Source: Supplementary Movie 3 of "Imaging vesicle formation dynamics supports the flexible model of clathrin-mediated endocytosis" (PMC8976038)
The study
The authors use STAR, a two-colour TIRF method, to measure clathrin arrival and nanometre-scale height changes of the clathrin coat together in living cells.

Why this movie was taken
It illustrates how individual clathrin events are classified by the timing of their two signals. A live Cos-7 cell (monkey kidney, fibroblast-like) expresses clathrin light chain A carrying both EGFP and iRFP713; under the standard protocol cells were serum-starved, then given EGF (100 ng/ml) just before imaging. Top: overlay of TIRF 488 (EGFP, cyan) and TIRF 647 (iRFP713, magenta), showing clathrin near the coverslip. Bottom: "Curvature" (fire colours), the height change (Δz) computed from the 647/488 ratio relative to the first ten frames. The lower-left inset in each panel enlarges the boxed region. Other solid or dotted squares, where present, are software classification marks, not structures. Printed clock 0 to 298.8 s; roughly 1 s per movie frame (standard acquisition every 0.3 s). Scale bars 20 µm, inset 5 µm.

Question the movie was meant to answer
At individual clathrin spots, when does the curvature signal change relative to the clathrin signal, and does this timing differ between spots?

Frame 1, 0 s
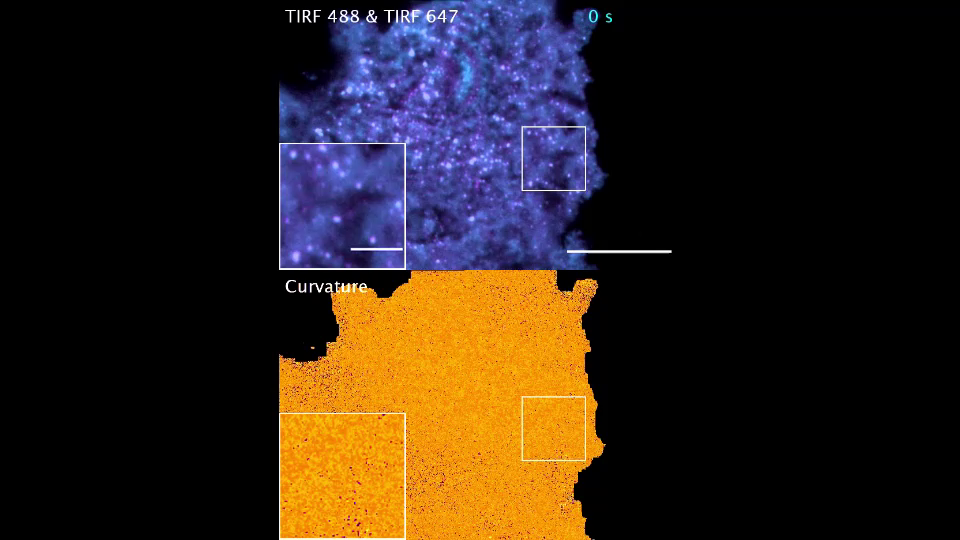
Clathrin coats already stud the adherent underside of this Cos-7 cell. Each coat is a lattice of three-legged triskelia, which adaptors such as AP2 recruit to PIP2-rich membrane and cargo. EGF given after starvation should load some sites with activated EGF receptor, though no marker here identifies cargo. Coats normally grow, bend the membrane into a pit, and lose their clathrin after dynamin cuts the vesicle free. The open question is whether the lattice curves as it assembles or first grows flat and bends later.

Because light chain A carries both fluorophores, total signal reports clathrin arrival. The 488 field fades faster with depth than the 647 field, so a coat that lifts inward should lose EGFP signal faster than iRFP713 and raise the 647/488 ratio.

At time zero, coats of many ages are probably present: puncta range from faint to bright, with larger, clustered ones that may be neighbouring pits or longer-lived plaques. The haze between them is probably largely unassembled cytosolic clathrin. The nearly uniform curvature map does not mean these coats are flat. Height change is referenced to the first ten frames, so existing pits read near zero, and the scattered outlying pixels, commonest in dimmer areas, are probably ratio noise. Sites that begin later will be most informative.

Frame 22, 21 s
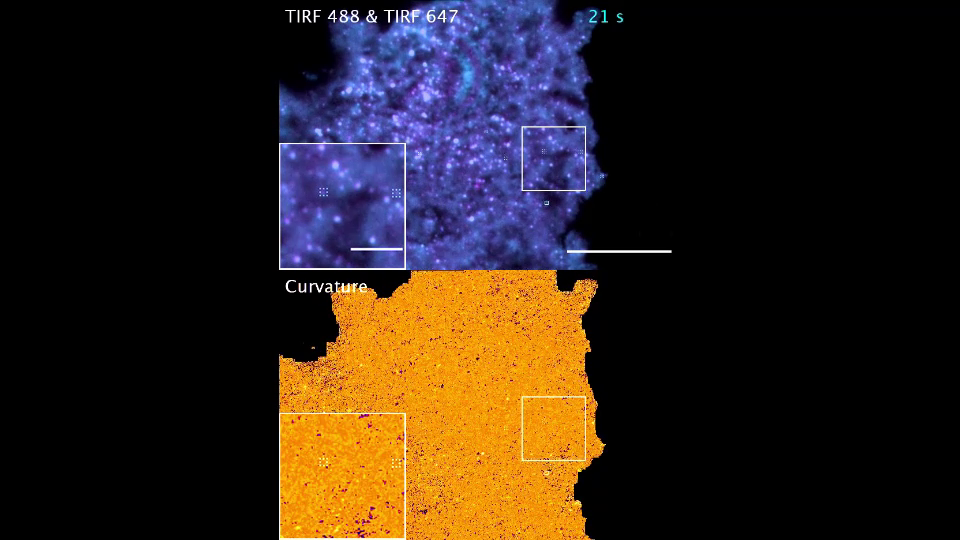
New clathrin sites are starting among coats that mostly stay put. Near the cell edge, two sites were picked up in the enlarged region, the first by about 11 s and the second by 18 s, on membrane with no bright coat at time zero. By 21 s the first has roughly half the contrast of established coats, while the second is still close to the haze, as expected for small lattice patches. About 1 µm from the second, an unmarked coat is filling faster and already rivals its neighbours.

Both marks are dotted, which the movie's legend assigns to flat-to-curved events: clathrin first, bending later. So far that fits, because neither site shows a height signal clear of the noise.

Most brighter puncta keep their positions, which fits coat lifetimes of tens of seconds to minutes seen in other cells. Scattered spots across the height map now depart from baseline in both directions. Some rises may be coats bending inward, and some falls may be coats that were already curved during the reference period and have since left, but many flicker between moments or sit in dim areas, where the ratio is unreliable.

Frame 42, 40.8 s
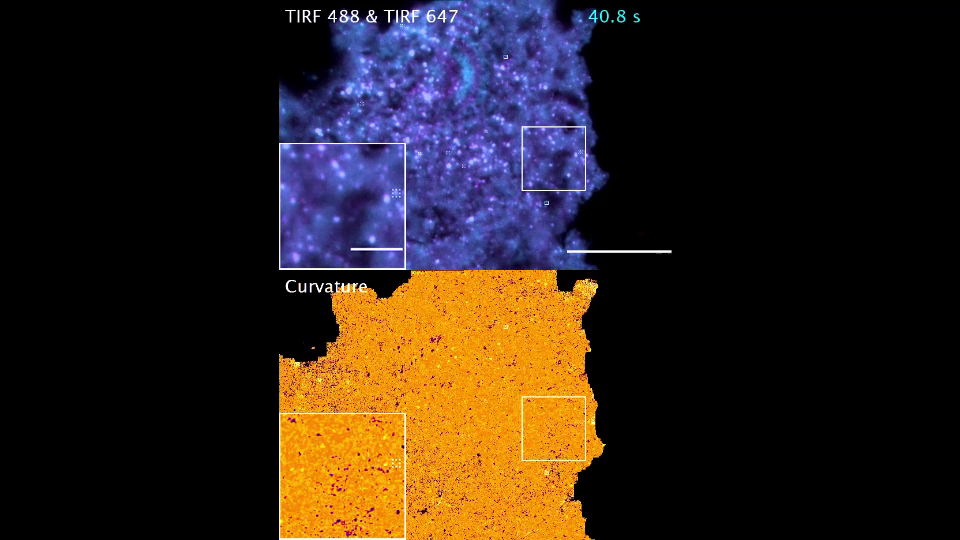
Clathrin and membrane height rise together at one coat near the cell edge, while its neighbours gain clathrin without resolvable bending. At an unmarked spot at the margin of the clathrin-poor furrow in the enlarged region, both signals reach half their peak by about 24-26 s, peak near 30 s and are gone by about 36 s. Each fluorophore sits on the same light chain, so a joint, compact rise and fall fits a small coat that curved as it assembled and then left, although a single brief event is not proof.

The first dotted site ends at about 35 s, after some 25 s. The second has roughly doubled its clathrin since 21 s and is now almost as bright as established coats. Neither shows a height rise clear of the noise, although their mark class, flat-to-curved, means that the software detected later bending; the displayed map may simply hide a small lift.

The unmarked coat about 1 µm from the second site is fully bright by about 30 s. Its main body stays near baseline height and only its inner edge lifts, so most of this lattice probably grew flat.

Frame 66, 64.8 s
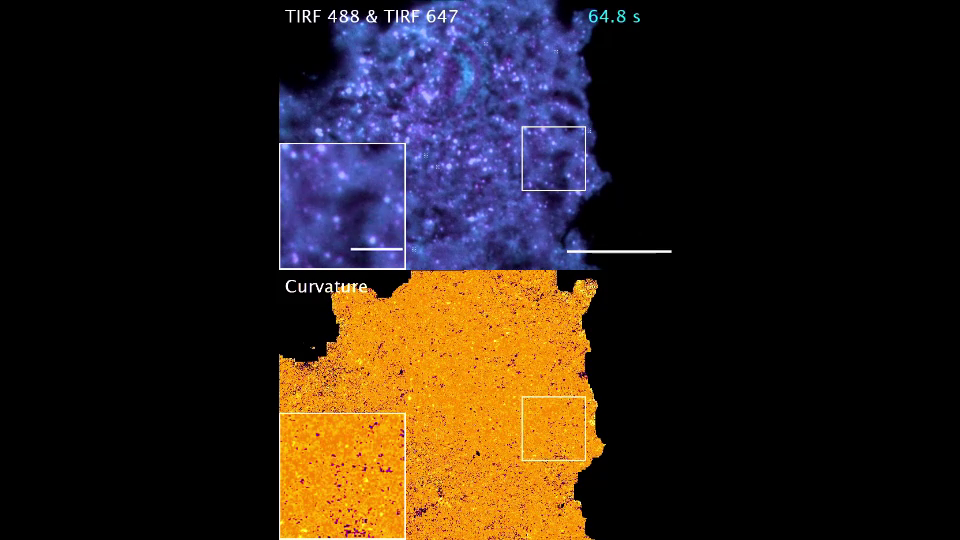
Coats keep turning over, and the second dotted site near the cell edge has also come to an end. It was tracked until about 47 s, a detected life of some 30 s, and no bright coat remains there. Its clathrin had reached nearly the level of established coats, and the authors' software classes it, like the first, as flat-to-curved, so a late bend and vesicle release is the likelier reading. The displayed height map shows no rise clear of the noise there, so the bend itself cannot be confirmed by eye. Brighter neighbours persist, so the loss is local rather than a cell-wide shedding of clathrin.

In the central membrane, three tracked sites end by about 61 s, while two new ones are picked up nearby at about 53 and 57 s. Initiation and loss thus run side by side, with sites out of step.

One height drop in the cell interior has deepened since about 45 s and is still there at 64.8 s. Clathrin at the same place has fallen by roughly a quarter since time zero, so coats that were already curved at the start may have left, though local membrane settling is also possible.

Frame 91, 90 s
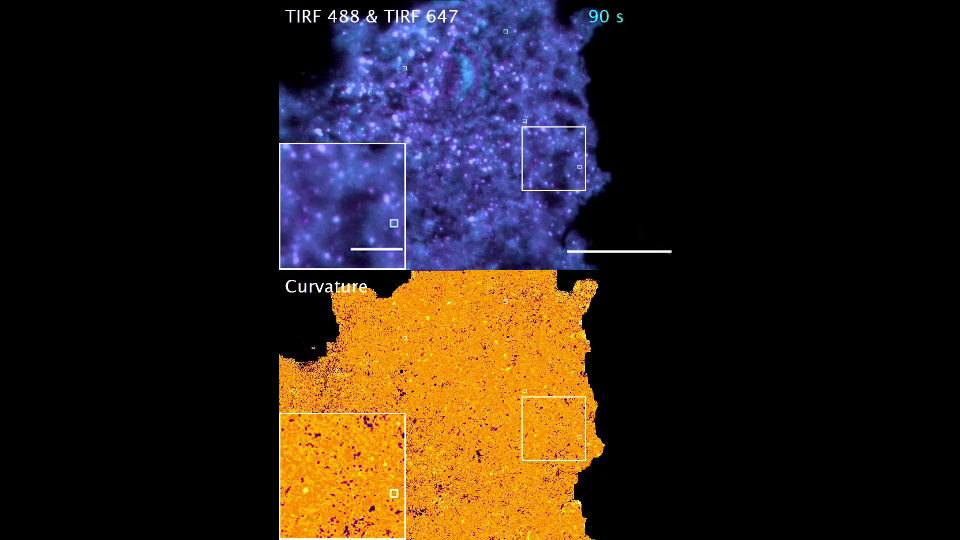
Near the cell edge, coats gain clathrin and height together. In the enlarged region, an unmarked spot beside the clathrin-poor furrow grows from about 68 s; clathrin and height reach half their peak within a second or two of each other, near 76 s, and both peak at about 83 s. That is what a coat curving while it assembles should look like. A second, closer to the edge, brightens from about 75 s, with its height following by a few seconds and still rising at 90 s.

The bright lower coat loses about a third of its contrast between 65 and 80 s but stays distinct at 90 s, with a height drop over it. Since heights are relative to the first ten frames, part of a curved lattice may have left, or the remaining coat may lie flatter than at the start.

A new site is picked up here by about 83 s, another in the central membrane, and two more follow by 90 s. Their solid marks denote, in the movie's legend, constant curvature, meaning that clathrin and bending begin together; other work describes this mode in static Cos-7 and endothelial cells (PMC10802377). The enlarged one shows no height rise in the map. Three older tracked sites end meanwhile.

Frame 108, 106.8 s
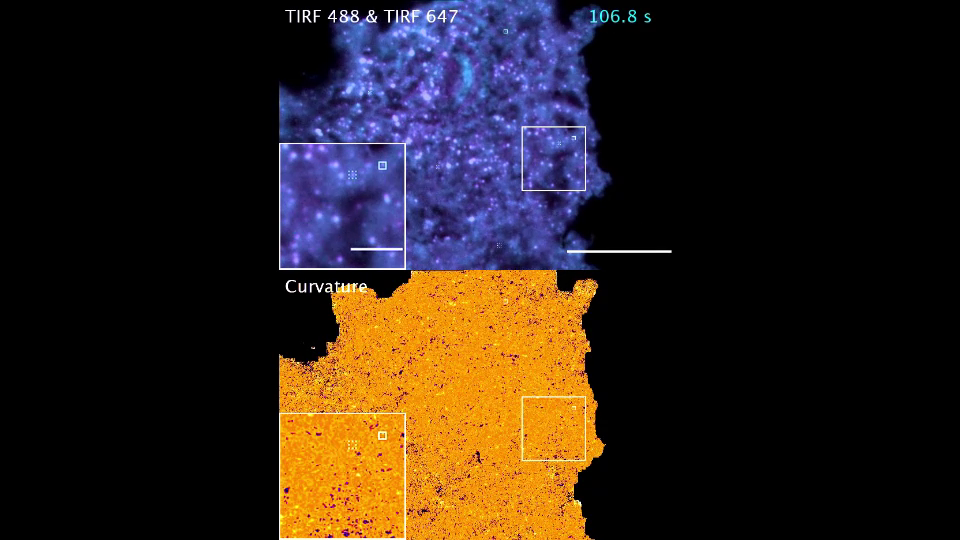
Coats that lifted while assembling now lose both signals. In the enlarged region, the spot beside the furrow is gone by about 96 s, its clathrin and height falling in step. The coat nearer the edge peaks in both at about 94 s and is declining at 106.8 s. Joint loss fits a bent coat that has been released and uncoated, although no dynamin or auxilin is labelled to confirm scission.

The solid-marked site ends at about 97 s, after some 15 s. Its clathrin stayed modest and its height did not rise visibly, so the constant-curvature class given to it cannot be checked in the map.

A dotted site is picked up by 91 s and its clathrin is already climbing steadily while its height stays at baseline, the order expected of a flat-to-curved event. A solid-marked site joins it about 3 µm away by 106 s, so sites with different timing share nearly the same membrane, which points to local factors such as adaptors, cargo or membrane tension.

The lower coat stays dim, then begins to regain clathrin after about 100 s as the height drop over it fades. Several tracked central sites end, while others persist, and the interior drop remains, more like a lasting height change than flicker.

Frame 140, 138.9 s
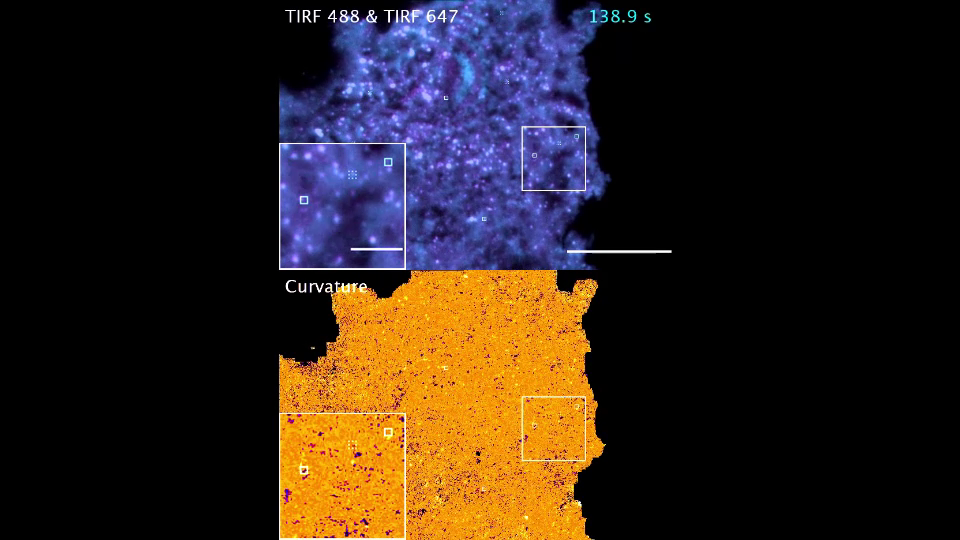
Near the cell edge, two coats build up much clathrin while staying flat, and a third lifts as it grows. The dotted site picked up by 91 s climbs for about 40 s until, near 132 s, it matches the brightest coats, then starts to fade. Its height stays at baseline apart from a brief lift near 133 s that barely exceeds noise. This fits its flat-to-curved class: a large lattice first, with any bending late. Closer to the edge, an unmarked coat reaches full brightness by about 120 s and still shows no height rise at 138.9 s.

The solid-marked track shifted about 0.65 µm at about 115 s, then stayed put, more likely a short event followed by a fresh start next door than one coat sliding. Just beside its new position, a punctum gains clathrin from about 116 s, and a compact height rise appears there within seconds and recurs throughout. Flat and curving assembly thus run side by side on the same membrane.

Another solid-marked site joins by 138 s. In the central membrane, two sites tracked at 117.9 s end by about 128 and 134 s, while one picked up by 123 s continues, so lifetimes differ widely between sites.

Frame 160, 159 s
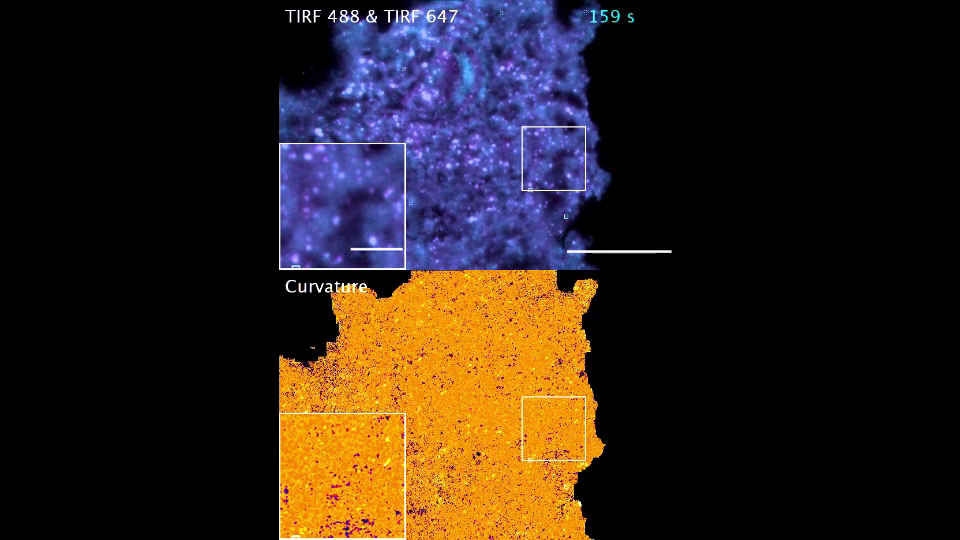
A coat that had stayed flat near the cell edge now lifts. Unmarked and bright since about 120 s, it showed no height change until a compact rise appeared at about 148 s, roughly 30 s after its clathrin arrived; its clathrin then starts to fall. That sequence is what a flat lattice bending late should show, though a new neighbour overlapping it could contribute. Another spot close by does the opposite: clathrin and height begin together at about 156 s and are both climbing at 159 s.

All three marked sites followed there end. The dotted one goes at about 147 s after 57 s; its clathrin had already collapsed from a peak near 132 s, consistent with release after a late bend. The inner solid-marked site ends by 152 s; its height climbs with its clathrin until just before the loss, as its constant-curvature class predicts. The one nearest the edge ends at about 157 s, while the compact height rise beside it is still present.

Brighter neighbouring coats remain, so these losses are local. A new solid-marked site is picked up at the margin of this region by 153 s, and others start farther along the cell edge from 145.8 s. The interior height drop persists, separate from these short-lived coats.

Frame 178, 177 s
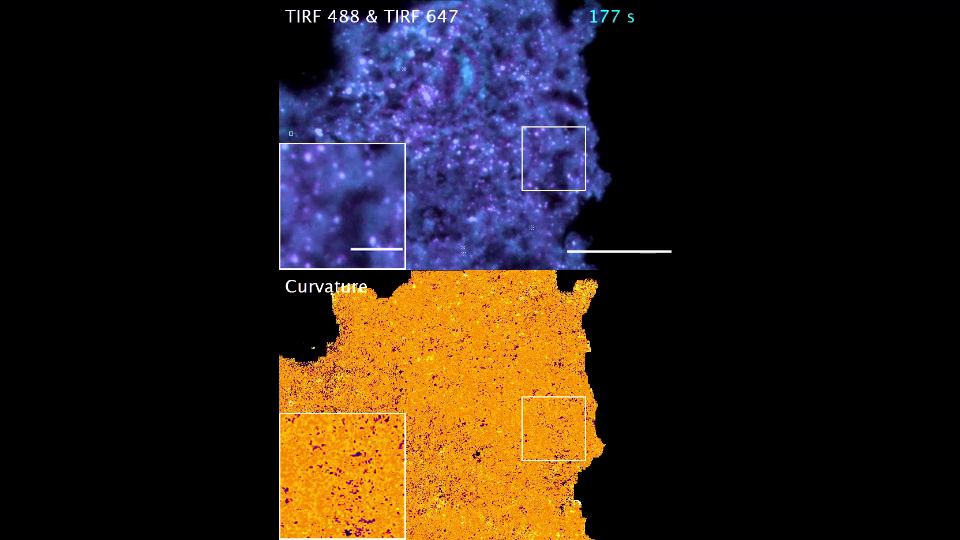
The coats that lifted near the cell edge leave, and no new marked site starts there for the moment. In the enlarged region, the spot whose clathrin and height began together at about 156 s peaks at 159-163 s and loses both by about 168 s, a coat life of only some 12 s. The neighbouring coat that lifted late has lost its clathrin by about 165 s. Its two signals fade within seconds of each other, so vesicle release with rapid uncoating is a reasonable reading; a coat simply leaving the evanescent field, or bending and then falling apart, remains possible.

The solid-marked site at the margin of the region ends at about 169 s, after some 17 s, and the one farther along the edge ended between 165 and 168 s. The software classes both as constant curvature, so their short lives need not mean failed assembly. The brighter coats stay in place.

In the lower central membrane, two dotted sites start about 1 µm apart, by 162 and 165 s, and both are still tracked at 177 s. Shared local cargo or PIP2 may favour both, but chance could also place them together. Another solid-marked site starts toward the opposite side of the cell by 174 s. The interior drop persists.

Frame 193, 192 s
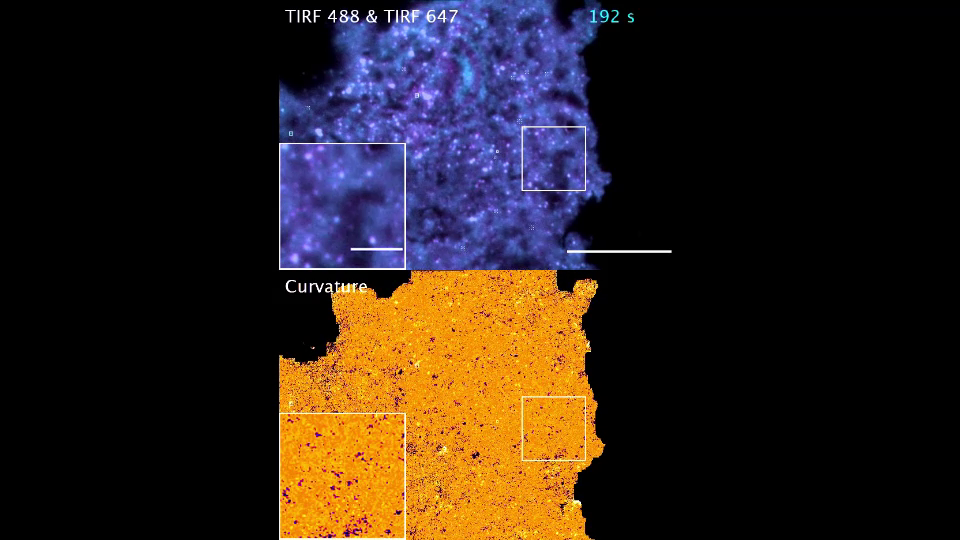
Clathrin initiation picks up again, and the pause near the cell edge proves brief. Two solid-marked sites start there, by 181 and 186 s, and end after only about 7 and 6 s. The second shows a small height lift together with its clathrin, as its constant-curvature class predicts, though it barely exceeds noise; the first shows none. Such brief events may be small coats that bend and leave, or coats only partly captured by the tracking.

Elsewhere, about twice as many sites are tracked at 192 s as at 177 s, with new starts across the central membrane and toward the opposite side. One of the two adjacent dotted sites ends by about 184 s while its neighbour continues to nearly 30 s, so shared surroundings did not give them the same fate.

A height rise stands out in the interior by 186.9 s and persists to 192 s. It lies along one flank of a small area where clathrin has fallen to about a third of its starting level, with a height fall on the other flank. Without an obvious coat, and with changes of both signs, ratio error or broad membrane lifting is likelier than pit bending. The separate interior drop persists.

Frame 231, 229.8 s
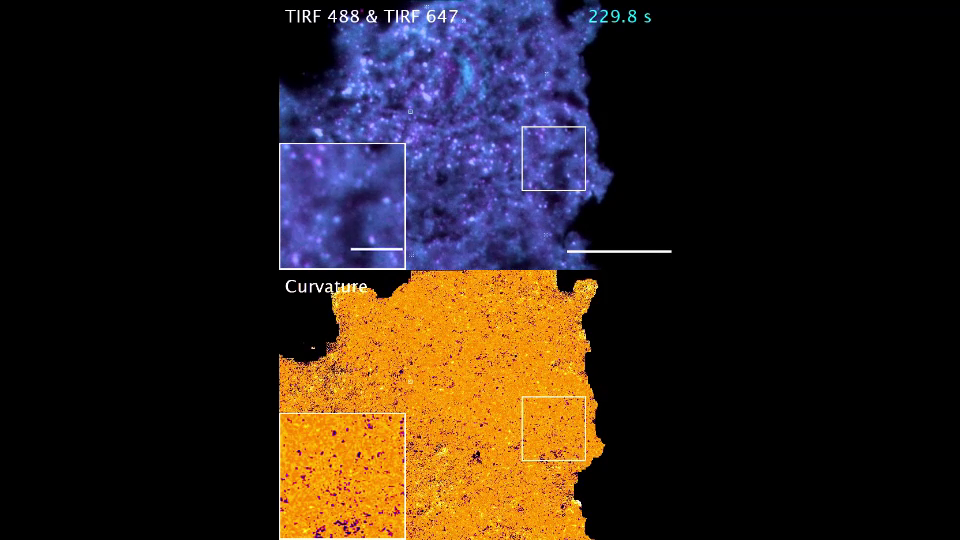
Several coats in the enlarged region bend and leave, with different delays between clathrin and height. In one, clathrin builds up from before 192 s and height lifts only from about 194 s, more than 10 s behind, before both fall by about 215-222 s. In another, clathrin reaches half its peak at 204 s and height at 208 s, and both vanish by 216 s. A third, near the lower margin, has clathrin at 207 s and height at 214 s, and is gone by 222 s. Their height rises are compact and sit on the coats, so bending starts nearly with clathrin at some sites and clearly later at others.

A smaller dotted mark, the legend's class for nucleation, in which curvature comes before clathrin, is tracked from 198 to 223 s, about 26 s. No early lift stands out before it appears, and the mark hides its interior, so this rarer order cannot be checked here.

The bright lower coat weakens by about a quarter after 217 s but persists, more like partial turnover than vesicle release.

Fewer sites are tracked now, about half the number at 192 s, but a new solid-marked one starts in the central membrane by 229.8 s. The interior height rise waxes and wanes, and the interior drop persists.

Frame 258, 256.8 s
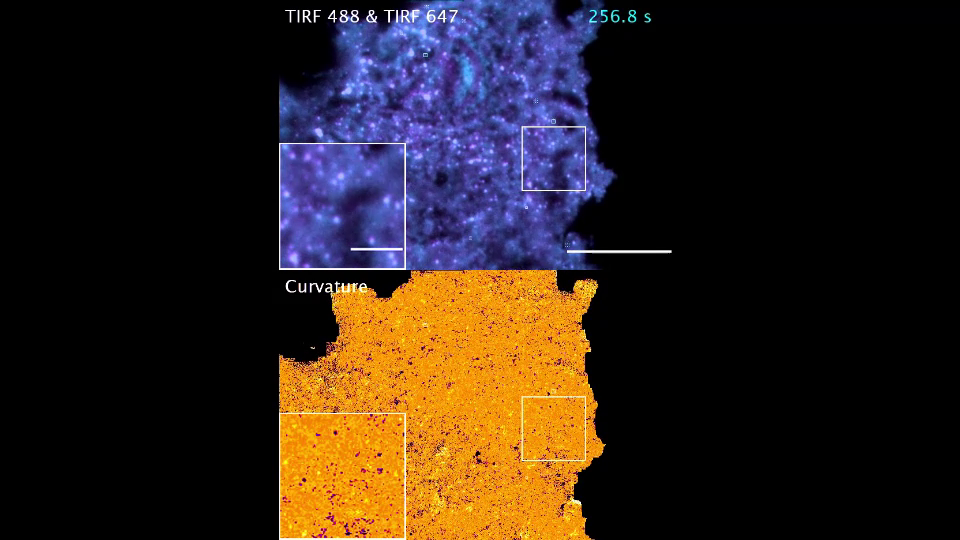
Coat assembly continues near the cell edge, some of it flat and some with immediate bending. In the enlarged region, one punctum roughly doubles in contrast and a second coat becomes distinct about 1 µm from an established one by 243.9 s; both remain at 256.8 s. This fits triskelia adding to stabilised lattices, although a coat settling closer to the coverslip would also brighten. Neither shows a clear, lasting height rise, so clathrin accumulates without resolvable bending. By contrast, a brief unmarked coat on the inner side of the region gains clathrin and height within about a second of each other, near 230 s, and loses both by 237 s.

In the central membrane, the solid-marked site noted at 229.8 s ends by 238.8 s. Another, among crowded bright coats, is tracked from 234 to 252 s and is gone by 256.8 s, about 18-27 s in all. New sites start by 247.8 and 252 s, including one just outside the enlarged region, so turnover remains unsynchronised.

The interior height rise flanks a sharper, round patch where clathrin is now about a fifth of its starting level, favouring membrane lifting or ratio error over pit bending. The separate interior drop shrinks but persists.

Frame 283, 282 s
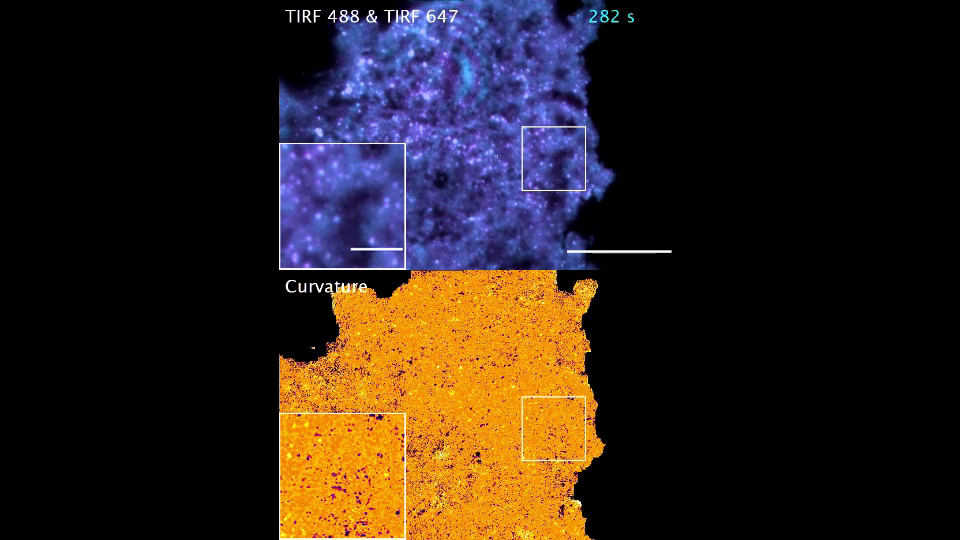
Coat turnover near the cell edge now runs toward loss. In the enlarged region, the central punctum stays strong until about 268 s, then fades over some 10 s and is mostly gone by 280 s. Of the close pair there, one coat fades between about 260 and 270 s, while its neighbour stays bright until about 276 s and is much weaker at 282 s. Even coats about 1 µm apart are lost on separate schedules, as expected if release or collapse depends on each lattice. No height rise accompanies the central punctum's loss, so in-place disassembly or a move out of the evanescent field remains possible.

Beside the longer-lived partner, a new lobe of clathrin appears at about 262 s and lifts within about 5 s; its clathrin is falling at 282 s while its height is still raised, as expected of a coat drawn inward before it is lost. On the inner side of the region, another coat gains clathrin and height together at about 261 s, peaks near 268 s and loses both by about 275 s.

The solid-marked site just outside this region ends by 261 s, and another in the central membrane lasts only about 5-10 s around 261-265 s. Three dotted sites are tracked at 282 s. The interior height rise and drop persist.

